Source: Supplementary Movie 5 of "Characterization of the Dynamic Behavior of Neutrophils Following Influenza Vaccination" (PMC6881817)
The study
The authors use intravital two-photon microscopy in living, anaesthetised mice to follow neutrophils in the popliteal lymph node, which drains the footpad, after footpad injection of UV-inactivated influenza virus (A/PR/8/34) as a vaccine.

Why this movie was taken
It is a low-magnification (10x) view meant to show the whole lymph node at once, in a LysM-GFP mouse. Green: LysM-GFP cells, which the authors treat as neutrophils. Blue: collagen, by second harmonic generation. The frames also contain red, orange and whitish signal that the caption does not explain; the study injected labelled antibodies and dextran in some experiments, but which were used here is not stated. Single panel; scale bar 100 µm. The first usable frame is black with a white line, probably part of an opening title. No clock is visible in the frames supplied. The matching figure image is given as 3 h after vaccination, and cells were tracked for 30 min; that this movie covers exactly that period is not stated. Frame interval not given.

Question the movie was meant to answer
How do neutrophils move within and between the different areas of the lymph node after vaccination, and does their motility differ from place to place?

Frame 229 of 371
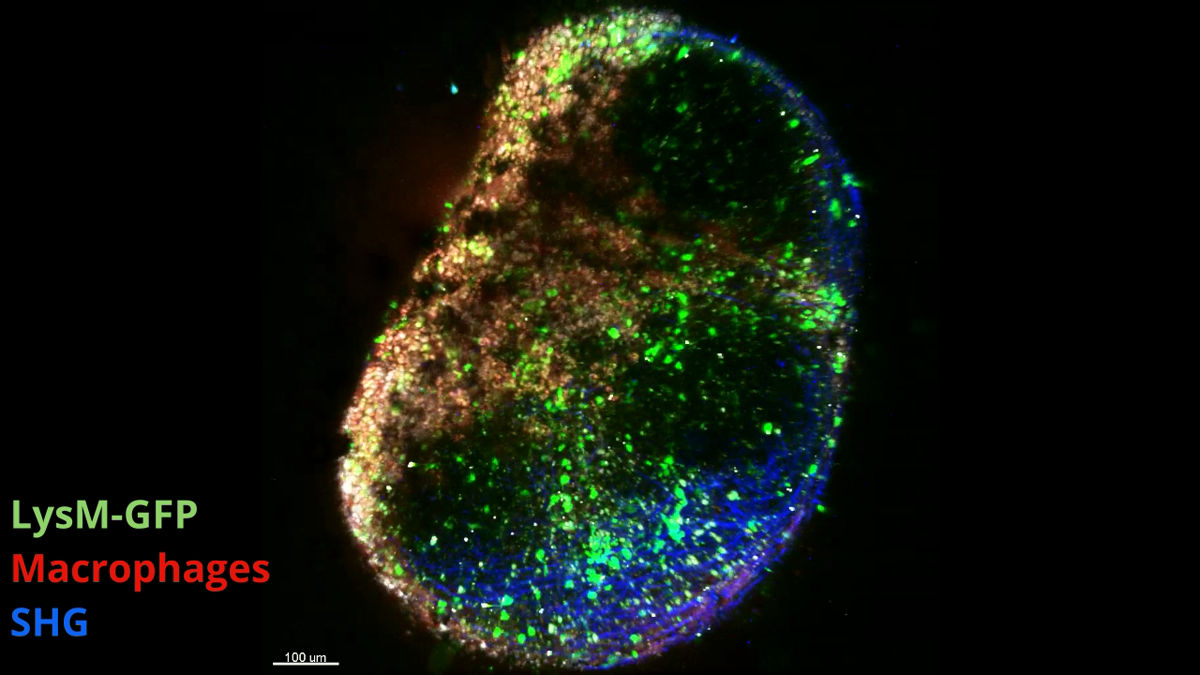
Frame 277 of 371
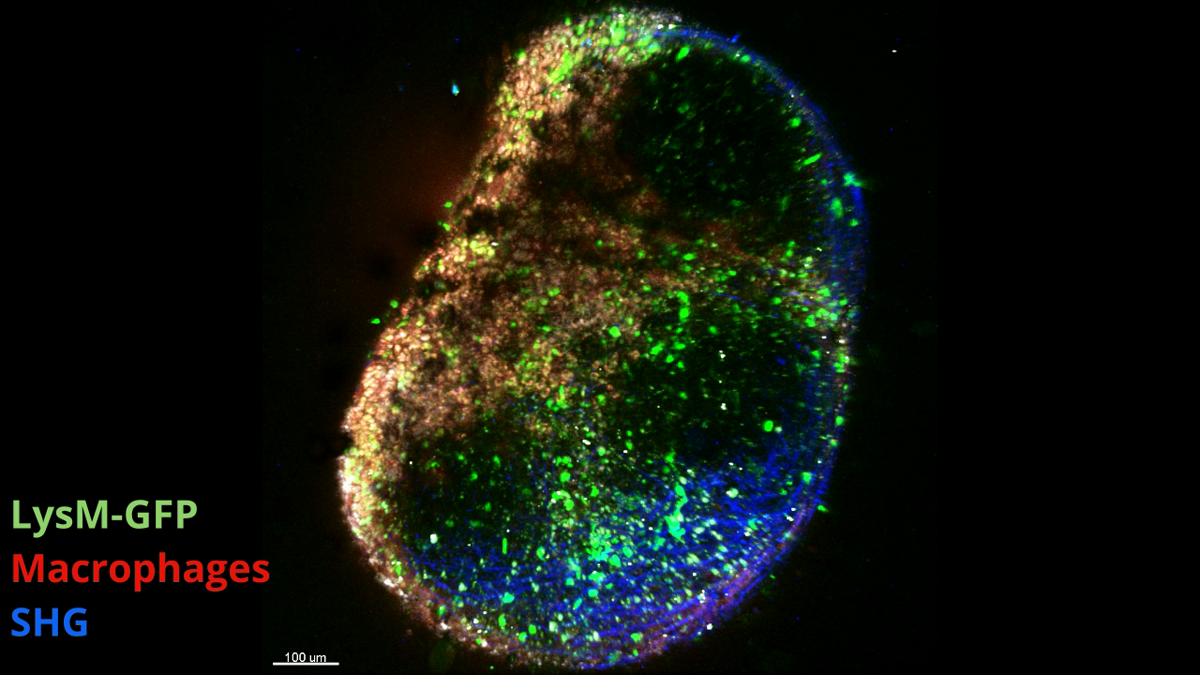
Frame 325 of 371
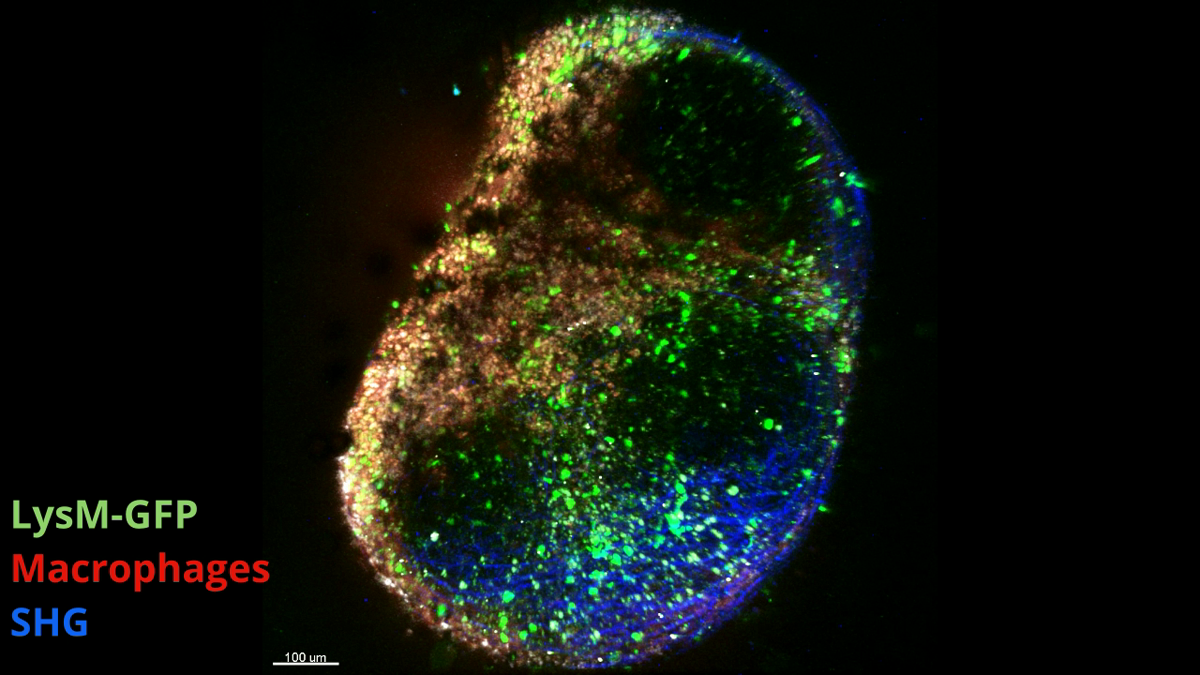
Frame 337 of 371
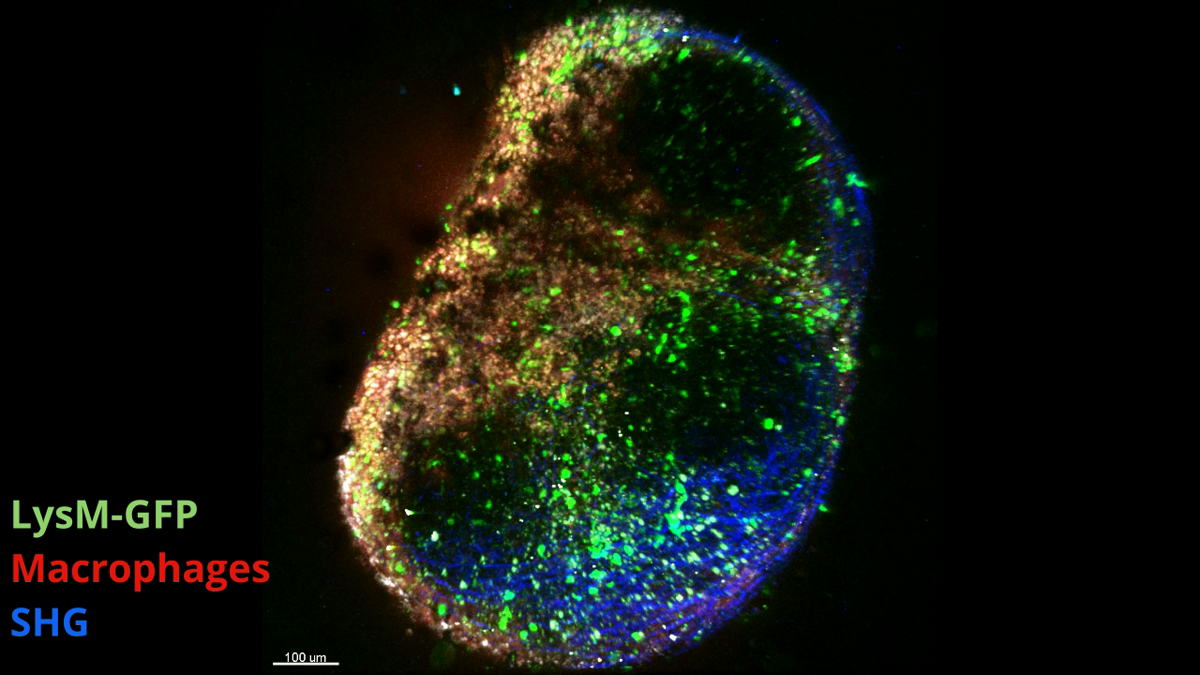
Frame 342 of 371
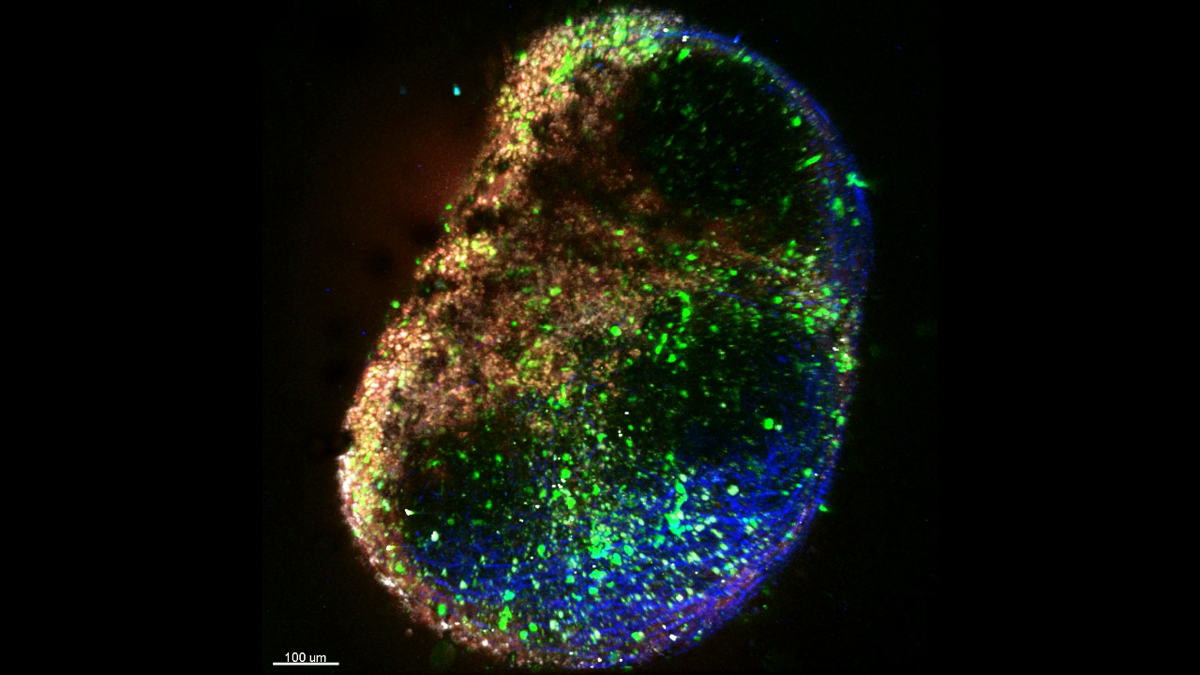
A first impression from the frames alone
A LysM-GFP cell makes an out-and-back trip along nearly one path. Seen: a cell leaves stationary cells at the rim and merges with the outline of a fixed bright cell. A rod-shaped cell emerges on the far side, stops in the collagen-rich area at about 277-285, then retraces its path to the rim side. Identity through the contact is inferred. A clean reversal is unusual for a random walk. It suggests a physical track (fibre, vessel, sinus wall), a lost or reversed attractant gradient, or reverse migration toward the entry site. A single cell relocating both ways also means compartment occupancy at one time point need not show direction of traffic.

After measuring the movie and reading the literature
A neutrophil retraces its own path
In a vaccinated mouse lymph node, one green immune cell out of 34 tracked left the rim, travelled about 90 micrometres inward past a fixed cell, and came back along nearly the same bent route; what held it to that route could not be tested.

What could not be tested comes first: the projected movie has no depth, no vessel or lymphatic label on the path and no receptor blockade. The cause of this event is therefore unknown.

What is seen is one cell. The movie holds 27 distinct images, each repeated six times. After drift correction, a LysM-GFP cell leaves a group at the lower rim, reaches a fixed bright cell, passes along its left side and runs inward as a rod about 27 by 9 um. At frame 280 it is about 90 um from the contact; one image later it is returning. It passes the fixed cell on the same side and joins the rim group at 340. Its return points lie about 1 um from the outward path and repeat its bend. This is 1 of 34 automatic tracks, and 1 of 15 with out-and-back excursions; the other 14 gave no confirmed retrace. There is no long stop, and the turning point lies just past the densest collagen, by eye inside follicle 1. The reversal happens in the open; identity through the contact is inferred.

A physical track is the leading explanation, at about 45%, but it was not seen. The route crosses collagen fibres, no coloured line marks it, and no other cell uses it. Simulated turning rarely reproduces the overlap at a strict limit (about 1-7% after allowing for 15 excursions), but at a looser limit the chance may reach 11-50%, and the test presupposes the U-turn. Movie 4 has one confirmed shorter case among 11 scorable excursions: a cell moves about 17 um and back within the outline of a dextran-filled vessel. Movie 6 gave 0 confirmed of 31. In the main movie, a second cell joined the same rim spot as the traveller returned, so attraction to a small cluster, with deflection by the fixed cell, remains a serious rival. The cell's rounded wandering beforehand argues against a capillary.

The paper's Fig. 6 reports two-way percentages between areas, and its text mentions direction changes between swarms, but I found no single-cell round trip. The nearest opened paper shows in-line reversal of neutrophil-like cells in channels; retracing on footprints is known in other cells; a review holds that tissue neutrophils follow no predetermined paths. What remains new is one well-measured example in a living lymph node. It justifies a systematic count in the original stacks, and no general claim about neutrophils.

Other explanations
Return to a rim attractant or nascent cluster, without a track (about 25%). For: a stationary cell at (505,623) was joined by a second rim cell moving from (487,643) to (500,634) during frames 292-334, and the traveller arrived at 340; the paper describes rim swarms and cells changing direction between clusters. Against: does not by itself explain the shared bend, though deflection by the fixed cell could. Untested: any gradient.
Capillary confinement (about 10%). For: rod shape; the Movie 4 case. Against: no vessel label here; the cell was rounded and wandered among rim cells beforehand.
Chance or steric deflection in a persistent walker (about 10%). For: the looser simulation limit above; the bend is only about 5 px and lies beside the fixed cell. Against: the strict-limit simulation.
Memory of a self-made tunnel or footprint (about 5%). Known in other cells; nothing tests it here.
Two cells exchanged at the contact, or legs at different depths (about 5%). The apex reversal is contact-free, so exchange affects only rim-side identity. Depth untestable.
Artefact: drift, repeated frames and line streaks were checked and none produces the V; neighbouring cells stay still.

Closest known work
Nearest opened: PMC8595366 (passages): HL60 neutrophil-like cells in straight channels reverse in line when the rear is stimulated; slower, weakly polarised cells reverse more. Left as new: one such out-and-back path in a living lymph node, without knowing that a channel was present.
PMC8257581 (passages opened): cells on patterned tracks oscillate over their own footprints; the passages used MDCK cells, in vitro.
PMC9038224 (abstract and passages opened): review stating that tissue neutrophils do not follow predetermined paths; also covers reverse migration. One cell does not overturn this, and it counts against a general track reading.
PMC12140350 (passages opened): pioneer neutrophils deform a soft interface and trailing cells move faster; no same-cell return in those passages.
PMC8231499 (passages opened): lymph-derived neutrophils mostly stay in sinuses; no retracing in those passages.
PMC6881817 (source; passages opened): two-way area percentages, no single-cell retracing.
Not opened, search abstracts only: PMC4192594 (neutrophil crawling in capillaries), PMC3401556 (reverse migration in zebrafish).

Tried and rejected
Collagen-fibre guidance: path crosses the fibres. Long pause: one slow step only. Second automatic hit near (570,597): two cells pass, probable linking error. Movie 6 hits: crowded. Front-rear swap: outline skew is inconsistent; only a tapered tail at 292-304 is suggestive, so the swap is not claimed. Vessel in the main movie: no label to test. Movie 4 low green inside the cell is partly circular because the cell mask required blue above green; the dilated vessel mask covers 37% of the crop, so 81-100% overlap is supportive only; point 389 is another object.

